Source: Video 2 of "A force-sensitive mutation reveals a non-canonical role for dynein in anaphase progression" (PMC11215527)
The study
The authors make missense mutations in the Drosophila Dynein heavy chain, the motor subunit of cytoplasmic dynein, and examine their effects in flies and on purified motors. One of these, S3372C, changes a serine to a cysteine in the microtubule-binding domain.

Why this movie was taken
It is part of the description of the mitotic apparatus in live early (preblastoderm cycle) embryos, control and S3372C. There are two panels side by side. The frames carry no genotype labels; from the caption order the left is taken to be control and the right S3372C. Jupiter-GFP (green) labels microtubules and Asterless-Cherry (magenta, labelled Asl-Cherry) labels centrosomes. Spinning disk confocal, a single focal plane, one image every 5 s (0.2 frames/s), binned 2 × 2. The printed clock is min:s and runs from 00:00 to 11:00. Scale bar 10 µm.

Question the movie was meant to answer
How are microtubules and centrosomes arranged in control and S3372C embryos, and what, if anything, changes over the period filmed?

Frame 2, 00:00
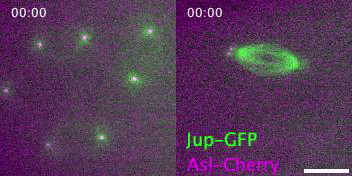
The early fly embryo is a syncytium: nuclei divide together in shared cytoplasm, alternating S phase and mitosis roughly every ten minutes without cytokinesis. Centrosomes nucleate microtubules, separate around each nucleus and become spindle poles. Dynein, walking toward microtubule minus ends, is known to hold centrosomes to nuclei and spindle poles, focus the poles, and carry checkpoint proteins off kinetochores so that anaphase can begin. S3372C lies where the motor grips the microtubule, so the movie tests which of these jobs suffers, and whether the mitotic cycle still runs.

The control embryo has no spindle in this plane. Its seven visible Asterless-marked centrosomes each organise a small Jupiter-labelled aster, and they lie well apart, which fits interphase or the approach to mitosis.

The S3372C embryo already has a spindle, about 15 µm long, tapered at both ends, with a microtubule-poor centre probably occupied by chromosomes, so it looks metaphase-like. Two Asterless dots sit just outside one pole, apparently not embedded in it, while the other pole has no clear dot. That centrosome may be missing, detached or out of this single focal plane. One frame cannot say whether this spindle is arrested or simply at a different cycle stage from the control.

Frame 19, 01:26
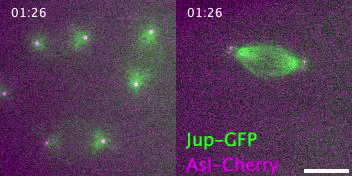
The control embryo is entering mitosis: its centrosomes finish moving apart, then switch from radial asters to building spindles. During the first minute Jupiter hardly changes, but partner centrosomes separate by roughly 0.5 to 0.8 µm (about 10 to 10.8 µm in the upper-left pair), so pole placement is still being completed. From about 01:00, Jupiter-labelled microtubules increase and become lopsided, and by 01:26 most point inward from the Asterless dot toward a partner centrosome, showing three pairs that probably flank three nuclei. The likely trigger is nuclear envelope breakdown, which would let microtubules reach the chromosomes and be stabilised there, though neither envelope nor DNA is labelled. This places the starting frame in late prophase rather than interphase.

The S3372C spindle keeps its length and bipolar shape, with no anaphase. Its microtubule-poor centre is less distinct, perhaps through a small focal shift. Asterless signal has become clear at the second pole, so that centrosome was probably out of plane, not missing. At the first pole the dots sit about 1 µm beyond the dense microtubules, consistent with weak centrosome–pole attachment; at the second they lie closer. Under 90 seconds is too short to call arrest.

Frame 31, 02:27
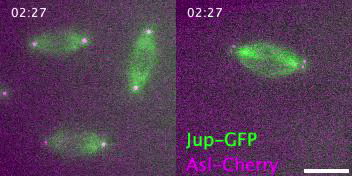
The control embryo has gone from paired asters to bipolar spindles in about a minute, roughly prometaphase. Jupiter-labelled microtubules grow inward from each Asterless-marked centrosome and progressively fill the dim space between partners; the best-focused pair is bridged by about 02:07 and the other two by 02:27. Centrosome spacing changes little (about 12 to 13 µm in that pair), so the poles were already placed and assembly mainly fills the nuclear region. Filling from the poles fits the fly's semi-closed mitosis, in which the envelope is known to open first beside the centrosomes, and chromatin and kinetochores probably help stabilise the arriving microtubules.

The S3372C spindle holds its length and shape, with no anaphase while the control builds whole spindles. Asterless now resolves into two dots about 1.2 µm apart at the second pole too, so both poles have shown doublets where each control pole has one dot. New centrioles are known to recruit Asterless only once they disengage from their mothers [PMC4046630], so the doublets are probably disengaged centrioles, which would be unusual in a normal metaphase and hints that this spindle had been held for some time before filming. A prolonged metaphase looks more likely than a stage difference, but arrest is unproven.

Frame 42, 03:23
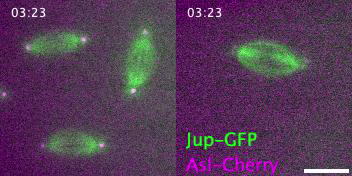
The control spindles mature from prometaphase to a metaphase-like state, probably as kinetochore fibres form and chromosomes align. Jupiter-labelled microtubules become denser toward the poles, and the bodies take on a spindle shape with faint lengthwise fibres and a dimmer middle, where chromosomes probably sit. Centrosome spacing increases slightly, most clearly in one spindle (about 11 to 12.5 µm) as it also tilts a little. That is gradual and there is no interzone clearing, so it is spindle adjustment, not anaphase; outward sliding by plus-end-directed motors, balanced by inward forces, is the likely basis.

The S3372C spindle stays near 16 µm between poles without anaphase, now more than three minutes in a metaphase-like form. Microtubules still run around and through its centre, so maintenance is not the obvious problem. Its Asterless signal fades at both poles, probably through focus or bleaching rather than centrosome loss.

Control Asterless dots also sit at the extreme tips, but embedded in Jupiter signal that reaches roughly three quarters of the pole's peak at the well-focused poles, against about a third to a half at the mutant dots. The difference is under a micron, so slightly looser centrosome attachment in the mutant remains possible, not established.

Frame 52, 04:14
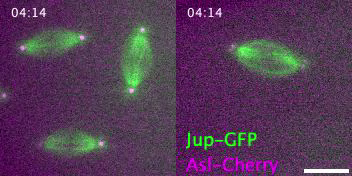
The control spindles hold a metaphase-like state: poles and microtubule bundles are still being refined, but sister chromatids have apparently not been released. Jupiter-labelled microtubules concentrate further near the Asterless-marked poles, leaving a dimmer equator where chromosomes probably sit. In the lower spindle, fibres arch around this centre. The upper-left spindle lengthens gradually from about 12.7 to 13.5 µm while tilting slightly, and the spindle at the right of the control panel barely lengthens. With no abrupt elongation or forming interzone, this is still spindle adjustment, probably a shifting balance of outward sliding and inward forces.

The S3372C spindle remains about 16 µm long, with fibres curving around a dim centre much as in the lower control spindle. Its architecture therefore looks broadly normal, and what is unusual is its persistence beyond four minutes. The checkpoint may be holding it there, but the control has not yet reached anaphase for comparison. Asterless reappears at one mutant pole, so the earlier fading there was mainly focus, not bleaching or loss.

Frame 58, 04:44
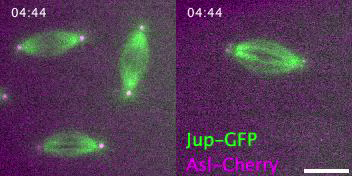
The control spindles are still lengthening, and the right-hand one now does so faster, which may be the approach to anaphase onset, although no sister separation can be inferred yet. Over 30 s, Asterless spacing grows from about 13.8 to 14.9 µm in the right-hand spindle, where it had been nearly steady until about 04:30. The upper-left spindle gains about 0.6 µm (13.4 to 14 µm), no faster than over the previous minute, and the lower one gains less than half a micron. Jupiter-labelled microtubules also thin at the middle of the first two. Outward sliding may be starting to outweigh inward forces in one spindle slightly ahead of its neighbours, as a cell-cycle signal spreading through shared cytoplasm would allow. Without a cleared interzone, late-metaphase stretching remains equally possible.

The S3372C spindle stays metaphase-like, gaining at most about half a micron, close to measurement error. From about 04:24, fibres flank a dark slit along its axis, as in the lower control spindle. That slit could be a gap between bundles sampled in this plane, so my earlier placing of chromosomes in the dim centre is less secure. Bundled, pole-focused microtubules persist, so the mutant spindle is not collapsing.

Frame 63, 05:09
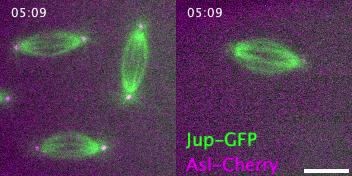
The control spindles have probably entered anaphase. All three keep lengthening: over 25 s, Asterless spacing grows by about 1 µm in the upper-left and right-hand spindles, and by about 0.7 µm in the lower one. From about 04:54, and most clearly in the first two, Jupiter-labelled microtubules thin in the middle and resolve into long bundles along the spindle's flanks, leaving bright caps near the poles. This would fit kinetochore fibres shortening as chromatids move poleward while interpolar bundles persist and slide apart, favouring anaphase over the late-metaphase stretching I left open. Chromosomes are unlabelled and no central spindle has formed, so sister separation remains an inference.

The S3372C spindle keeps its length, its pole-focused bundles and its axial slit, while its faint Asterless signal dims. If the control has entered anaphase, it did so within about four minutes of starting spindle assembly, whereas the mutant has stayed metaphase-like for over five. That strengthens the case for a metaphase delay or arrest, with checkpoint persistence one possible cause.

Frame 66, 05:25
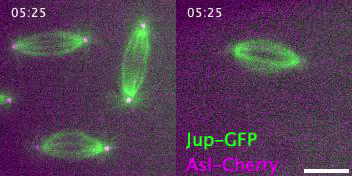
The control spindles are elongating faster, which supports anaphase with anaphase B-type pole separation under way. In 16 s, Asterless spacing grows by roughly 0.9 µm in the upper-left spindle (to about 16 µm), 1 µm in the right-hand one (to about 17 µm) and 0.7 µm in the lower one. That is close to 0.06 µm/s, against about 0.04 before. Jupiter-labelled microtubules thin further in the middle, while bundles along the flanks still link the bright polar caps. Probably kinesin-5 slides interpolar microtubules apart while reduced depolymerisation at the poles lets that sliding push them outward, as known from other fly embryo work. No dense central spindle is visible yet.

The S3372C spindle does not elongate. Its bundles bow around a clearer axial slit, but with pole spacing fixed this looks like bundle arrangement or focus, not anaphase. Its Asterless signal is now barely detectable, so centrosome position cannot be judged. The two embryos' behaviour is diverging, further favouring a metaphase delay or arrest.

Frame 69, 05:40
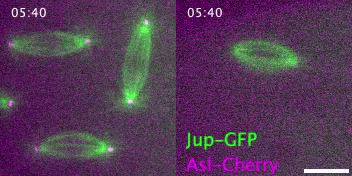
The control spindles continue anaphase B-type elongation without slowing. In 15 s, Asterless spacing grows by about 1 µm in the upper-left spindle (to 17 µm), 1.2 µm in the right-hand one (to 18 µm) and 0.8 µm in the lower one, or roughly 0.055 to 0.08 µm/s. In the right-hand spindle, the Jupiter-labelled polar caps also become narrower and more compact against the centrosomes, while thin fibres still run along the flanks and through the dim middle. Probably kinetochore fibres are shortening (anaphase A) as the remaining interpolar microtubules slide apart, though chromatids are unlabelled. No dense midzone has formed yet. The centrosomes stay at the tips throughout, so poles and centrosomes move outward together.

The S3372C spindle stays bipolar and does not elongate. Its axial slit becomes less distinct as its fibres dim slightly, which supports bundle arrangement or focus over chromatid separation. The delay therefore persists while the control spindles advance together.

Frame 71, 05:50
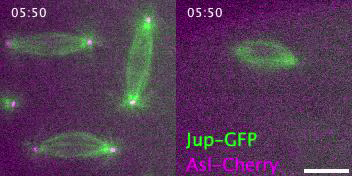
The control spindles continue anaphase B while their poles begin to change from spindle caps back toward radial asters. In 10 s, Asterless spacing grows by about 1 µm in the upper-left spindle (to roughly 18 µm), near 0.1 µm/s, and by 0.7 to 0.8 µm in the lower and right-hand ones (to about 17 and 18.7 µm). All three are therefore elongating at rates close to the 0.08 µm/s measured in other fly embryos [PMC3080273]; the differences are within what two frame steps can resolve. The centrosome at the panel's edge also moves, away from its presumed out-of-view partner. Jupiter-labelled microtubules increasingly surround the Asterless dots, especially at the right-hand spindle's lower pole, probably because falling Cdk1 activity favours astral growth. Flank bundles still join the poles, without a dense midzone.

The S3372C spindle keeps its length. Its fibres dim, more at one pole than the other, which could be spindle tilt or focus as easily as microtubule loss. There is still no sign of anaphase.

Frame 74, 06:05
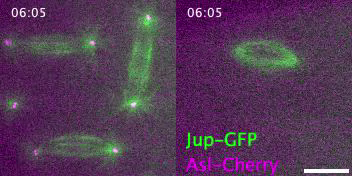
The control spindles are passing into late anaphase or early telophase, as the link between poles and spindle body thins. By 06:05 Jupiter-labelled microtubules are sparse just inside several Asterless-marked centrosomes, most clearly in the upper-left spindle and at both ends of the right-hand one, while bundles persist between them. Kinetochore fibres have probably largely disassembled, leaving interpolar microtubules as an early central spindle; the gaps may hold the unlabelled chromatids. Pole separation continues, by about 0.9 µm in the upper-left and right-hand spindles and 0.5 µm in the lower one in 15 s, slower than before in at least the upper-left and lower ones. Asterless signal looks double at the edge centrosome and the lower spindle's left pole, possibly centrioles disengaging.

The S3372C spindle stays about 15 µm long, with continuous fibres around its axial slit and no polar gaps. Its fibres remain as dim as at 05:50, without shortening, losing either pole or clearing a midzone, so the dimming does not look like spindle disassembly; focus is still the simplest explanation. It remains metaphase-like while the control nears mitotic exit.

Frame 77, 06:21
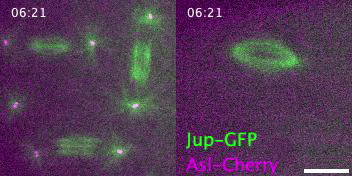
The control spindles move into telophase: the central spindle becomes a separate structure from the poles, as the gaps seen at 06:05 open fully. In about 15 s, the Jupiter-labelled bodies shorten from roughly 12–14 µm to 9–10 µm, with blunt ends, and brighten in the right-hand spindle. Probably microtubules outside the antiparallel overlap depolymerise while crosslinkers such as PRC1/Feo and kinesins stabilise the overlap. The microtubule-poor gaps probably hold the unlabelled daughter chromatin. Pole separation slows in the upper-left and right-hand spindles (about 0.6 and 0.4 µm gained), while the lower one gains nearly 1 µm, so its earlier lag was temporary. Several asters spread sideways, and Asterless at the right-hand spindle's lower pole elongates across the spindle axis, perhaps as centrioles disengage.

The S3372C spindle keeps its length and continuous bundles around the axial slit, without polar gaps or a separate central body. It therefore remains metaphase-like after more than six minutes, while the control embryo appears to be exiting mitosis.

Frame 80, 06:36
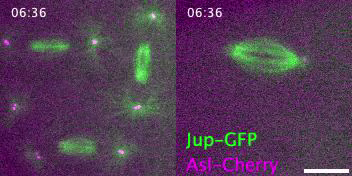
The control spindles finish elongating and compact their central spindles, as expected in telophase. Asterless spacing barely changes in the upper-left and lower spindles (about 19.5 and 18.5 µm) and grows only about 0.5 µm in the right-hand one, so anaphase B is ending almost synchronously. The Jupiter-labelled central bodies narrow and brighten, the right-hand one by about 1 µm to roughly 3 µm wide, while the lower one also shortens by over 1 µm. Probably crosslinkers are drawing antiparallel microtubules into tighter bundles as non-overlapping ends depolymerise. In the right-hand body the two ends are brighter than the middle, so microtubules, or Jupiter on them, are not most concentrated where the overlap should lie. Asterless is double at the edge centrosome and at both poles of the lower spindle, and stretches into a near-double signal at the right-hand spindle's lower pole, strengthening the case for centrioles disengaging and centrosomes preparing for the next cycle.

The S3372C spindle stays near 16 µm with its axial slit. Its polar bundles brighten and faint Asterless signal returns just beyond one pole, probably through refocusing, so that centrosome has not been lost. It shows no mitotic exit.

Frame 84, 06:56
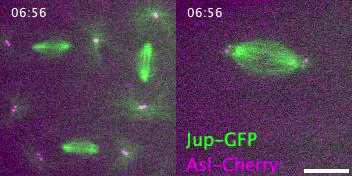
The control embryo has finished most pole separation and is now compacting its central spindles. Asterless spacing is steady in the upper-left and right-hand spindles (about 19.5 and 20.5 µm), and only the lower one gains about half a micron. The Jupiter-labelled bodies become narrower and slightly shorter (about 8 to 9 µm), and their brightest zones are now clearly the two ends rather than the middle. Microtubules may be gathering at the ends facing the daughter chromatin, or crosslinkers packed into the central overlap may leave less room there for Jupiter to bind. Asterless is now double at several poles, and just resolving at the left pole of the upper-left spindle, so centriole disengagement appears widespread.

The S3372C spindle remains bipolar and about 15 µm long, with no anaphase. From 06:46, Asterless doublets come back into view at both poles while the axial slit fades, so a focal shift is likely, and the slit depends on the plane. The dots are about 1.2 and 1.4 µm apart, slightly wider than the roughly 1.1 to 1.2 µm of the opening minutes. The doublets are thus a lasting feature of this spindle: centrioles have apparently disengaged at both poles without mitotic exit, perhaps because metaphase is prolonged.

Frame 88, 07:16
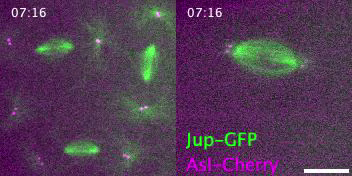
The control embryo remains in telophase while its centrosomes progress toward the next cycle. At the right-hand spindle's lower pole, the Asterless pair separates slightly, from about 0.8 to 1 µm, and the pairs at the edge centrosome, the upper-left spindle's left pole and the lower spindle's left pole widen by similar amounts. This gradual, shared separation supports centriole disengagement, probably permitted by falling mitotic kinase activity. Pole spacing changes by half a micron or less. The Jupiter-labelled central spindles persist at about 8 µm and stay brightest at their ends. The upper-left one tilts and now lies roughly 1.4 µm off the line between its centrosomes, and the lower one about 2 µm off, suggesting that these bodies are mechanically uncoupled from the asters. Without cytokinesis, they are not squeezed by a contractile ring.

The S3372C spindle stays about 15 µm long and metaphase-like. Its axial slit reopens as Asterless blurs at one pole, again tracking focus. The other pole keeps its doublet, so centriole separation there persists without anaphase, now beyond seven minutes.

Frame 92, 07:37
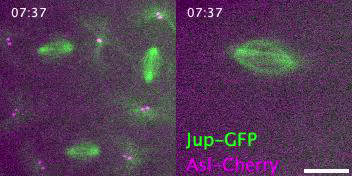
The control embryo remains in telophase, its central spindles beginning to regress while the centrosomes' paired foci move apart. Pole spacing is essentially unchanged. The Jupiter-labelled bodies in the upper-left and lower spindles shorten by up to half a micron and dim slightly, and their ends look rounder, probably because bundled microtubules are slowly depolymerising, although focus could add to the dimming. At the right-hand spindle's upper pole, Asterless goes from an elongated dot to two, extending the centriole disengagement seen elsewhere. The pair at its lower pole widens only slightly, from about 1 to 1.15 µm, and the other resolved pairs creep apart at a similar pace. Fine astral fibres still radiate from the centrosome at the upper-left spindle's right pole, so microtubule nucleation there persists as the central spindle declines.

The S3372C spindle remains bipolar, about 15 µm long and metaphase-like. Asterless fades at both poles while the polar bundles dim and several fibres and narrow gaps replace the single slit. Joint fading suggests a focal shift rather than centrosome loss or spindle disassembly, and no midzone forms.

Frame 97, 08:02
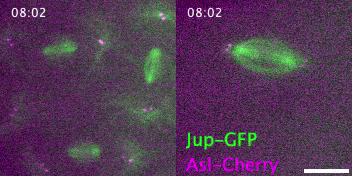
The control embryo stays in telophase, and its central spindles keep regressing. The Jupiter-labelled bodies dim gradually, and the upper-left one shortens by about 0.4 µm while the others hold their length, probably as microtubules are lost from the persistent antiparallel bundles. The upper-left body also shifts nearly 1 µm, and its right-hand centrosome moves the same way by a little less, so shared cytoplasmic movement probably contributes. Faint asters persist around the centrosomes. The Asterless pairs keep moving apart slowly: from about 0.9 to 1.1 µm at the right-hand spindle's upper pole, 1.15 to 1.3 µm at its lower pole, and 1 to 1.35 µm at the upper-left spindle's left pole. Fading at the left-side centrosomes could reflect focus or bleaching.

The S3372C spindle remains metaphase-like beyond eight minutes, with no sustained elongation or separate midzone. Its whole body dims by 07:47 and recovers within 5 to 10 s, too uniformly and reversibly for disassembly, so focus is the likely cause. By 08:02 its polar bundles are bright and Asterless reappears just beyond both poles, supporting retained centrosomes. The dim centre between them is not evidence of anaphase while the poles stay put.

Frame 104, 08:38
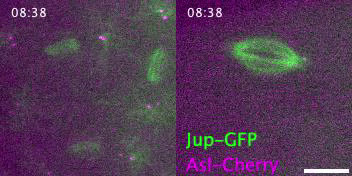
The control embryo is leaving telophase: its old central spindles fade while its new centrosomes move apart. The Jupiter-labelled bodies dim progressively, the lower one almost to background, yet shorten little, suggesting that bundles are now thinning along their length, though focus may contribute. The Asterless pairs separate from about 1 to 1.8 µm at the right-hand spindle's upper pole and from 1.2 to about 2.3 µm at its lower pole. The right centrosome of the upper-left spindle begins to look double. These growing distances go beyond initial disengagement, probably marking the start of centrosome separation for the next cycle. Dynein and other microtubule motors are known to help drive that separation around daughter nuclei.

The S3372C spindle remains about 15 µm long, without anaphase. Its fibres arch around the reopened axial slit as Asterless disappears at one pole but persists just beyond the other, again consistent with a focal shift. With the control preparing another cycle, the prolonged metaphase-like state looks increasingly like arrest.

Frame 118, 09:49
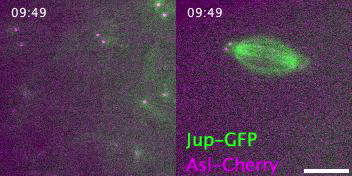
The control embryo has left mitosis, and its centrosomes are separating for the next cycle. The old central spindles lose their Jupiter-labelled microtubules steadily from 08:48 and are almost gone by 09:39, probably through depolymerisation; the nearby asters persist, so a focal shift alone is unlikely. Asterless pairs meanwhile move apart at every former pole that can be followed: from about 2.2 to 4.7 µm at the right-hand spindle's lower pole and 1.8 to 2.7 µm at its upper pole, 1.8 to 3.6 µm at the upper-left spindle's left pole and under 1 to 2 µm at its right pole, and 2.6 to 4.9 µm at the lower spindle's right pole. The fainter edge pair also widens, from about 2.4 to 4.4 µm. Astral microtubules and dynein on the daughter nuclear envelopes probably drive this.

The S3372C spindle remains about 15 µm long, without anaphase. At 09:23 both poles show Asterless doublets, about 1.4 µm apart; afterwards only one stays in focus as the axial slit fills. Centrioles have thus apparently disengaged without mitotic exit, yet do not migrate apart as in control. This further supports metaphase arrest with both centrosomes retained.

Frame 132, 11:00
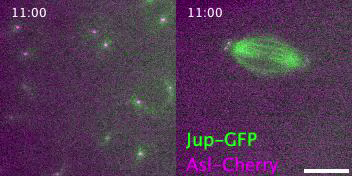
The control embryo completes much of its centrosome separation, resetting the spindle poles for another mitosis. Asterless pairs move apart from about 4.7 to 7.7 µm at the right-hand spindle's former lower pole, 4.9 to 8 µm at the lower spindle's former right pole, and 3.6 to 6.1 and 2 to 3.9 µm at the upper-left spindle's former left and right poles. Jupiter-labelled asters strengthen around several centrosomes, and the first pair curves microtubules around a dark space that is probably a daughter nucleus, suggesting centrosome maturation before the next spindle.

The S3372C spindle remains bipolar, about 15 µm long. It dims from 10:14 to 10:50, then recovers bright poles and an Asterless doublet about 1.3 to 1.4 µm apart, so focus again explains the fading. It is not wholly static: its mid-spindle is about 1 µm wider than at the start, a slow broadening that does not reverse with focus.

The control has thus gone from late prophase through mitosis and most of the way to the next, while S3372C shows no anaphase in 11 minutes. That strongly supports metaphase arrest despite an assembled spindle. Failed checkpoint-protein removal from kinetochores is a plausible cause, but defective attachments could also sustain the checkpoint; these markers cannot distinguish them.

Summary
The early fly embryo is a syncytium in which centrosomes organise microtubules into spindles, nuclei divide in near-synchrony, and spindle machinery is then dismantled and reset. The control embryo starts in probable late prophase with separated asters (00:00). From about 01:00 it fills the space between paired centrosomes with microtubules, completing spindles by 02:27 and reaching a metaphase-like state by about 03:23. The three spindles then speed up their lengthening within about half a minute of each other (04:30–05:05), with probable anaphase from about 04:54. Poles separate from roughly 13–14 µm to 19–21 µm, stopping near 06:36–06:56 as separate central spindles form (06:21). Asterless dots become pairs (about 06:05–08:38), central spindles almost disappear by about 09:39, and the pairs move up to about 8 µm apart by 11:00, ready for the next mitosis.

The S3372C spindle is already bipolar at 00:00 and stays about 15 µm long, with its centrosomes 16–17 µm apart, metaphase-like for all 11 minutes. Its changes in brightness, its axial slit and its centrosome signal come and go reversibly, probably with focus. Only a slow broadening, by about 1 µm, persists. Its microtubules are therefore maintained, but mitosis does not advance.

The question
In both embryos microtubules form bipolar spindles with Asterless near the poles, so S3372C does not prevent spindle assembly or, in this embryo, abolish centrosome association. Its Asterless dots lie slightly further from the dense microtubules than in control, most clearly at one pole, and in a companion chromatin movie weak asters lie well away from an S3372C spindle, so looser attachment is possible and may vary. The control changes from separate asters (00:00) to spindles (04:44), late anaphase (06:05), telophase (07:16) and separated centrosomes (11:00). The S3372C spindle shows no pole separation beyond about a micron of fluctuation, no central spindle and no disassembly, although Asterless doublets appear at its poles.

The movie answers the descriptive question clearly for these embryos and strongly supports a metaphase-like arrest. One mutant spindle, one focal plane and no chromosome or checkpoint marker leave chromosome alignment and cause unresolved here. The companion chromatin movie, whose caption reports no progression of metaphase in 57 of 60 recordings of S3372C embryos, indicates that the arrest is general.

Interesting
1. S3372C poles carry Asterless doublets without mitotic exit, at one pole from 00:00 and at the other from 01:36, widening only from about 1.1–1.2 to 1.3–1.4 µm, while control metaphase poles show single dots and control pairs later separate widely. New fly centrioles recruit Asterless once they disengage [PMC4046630], and mitotic delay causes premature disengagement in human cells, through residual anaphase-promoting complex and separase activity [PMC5474744]. Disengagement may therefore proceed during arrest, with migration needing mitotic exit or dynein. The doublets are fairly certain; the explanation is not. Test with centriole markers in three dimensions, and in control embryos arrested with the anaphase-promoting complex blocked or left active.

2. The mutant field holds one spindle, whereas the control field holds three and part of a fourth. Arrest may occur in a very early cycle, before nuclei multiply. Confidence is low, because one small plane could miss neighbours. Count nuclei in whole, DNA-stained embryos of known age.

3. Control central spindles are brightest at their ends (06:36–07:16), and two drift off their pole axes (by 1.4 and 2 µm at 07:16). Microtubules may gather near daughter chromatin, or the packed overlap may exclude Jupiter, and the bodies may be uncoupled from the asters. Confidence is moderate for the pattern, low for the mechanism. Image histone, Feo and EB1, and cut the linking fibres by laser.

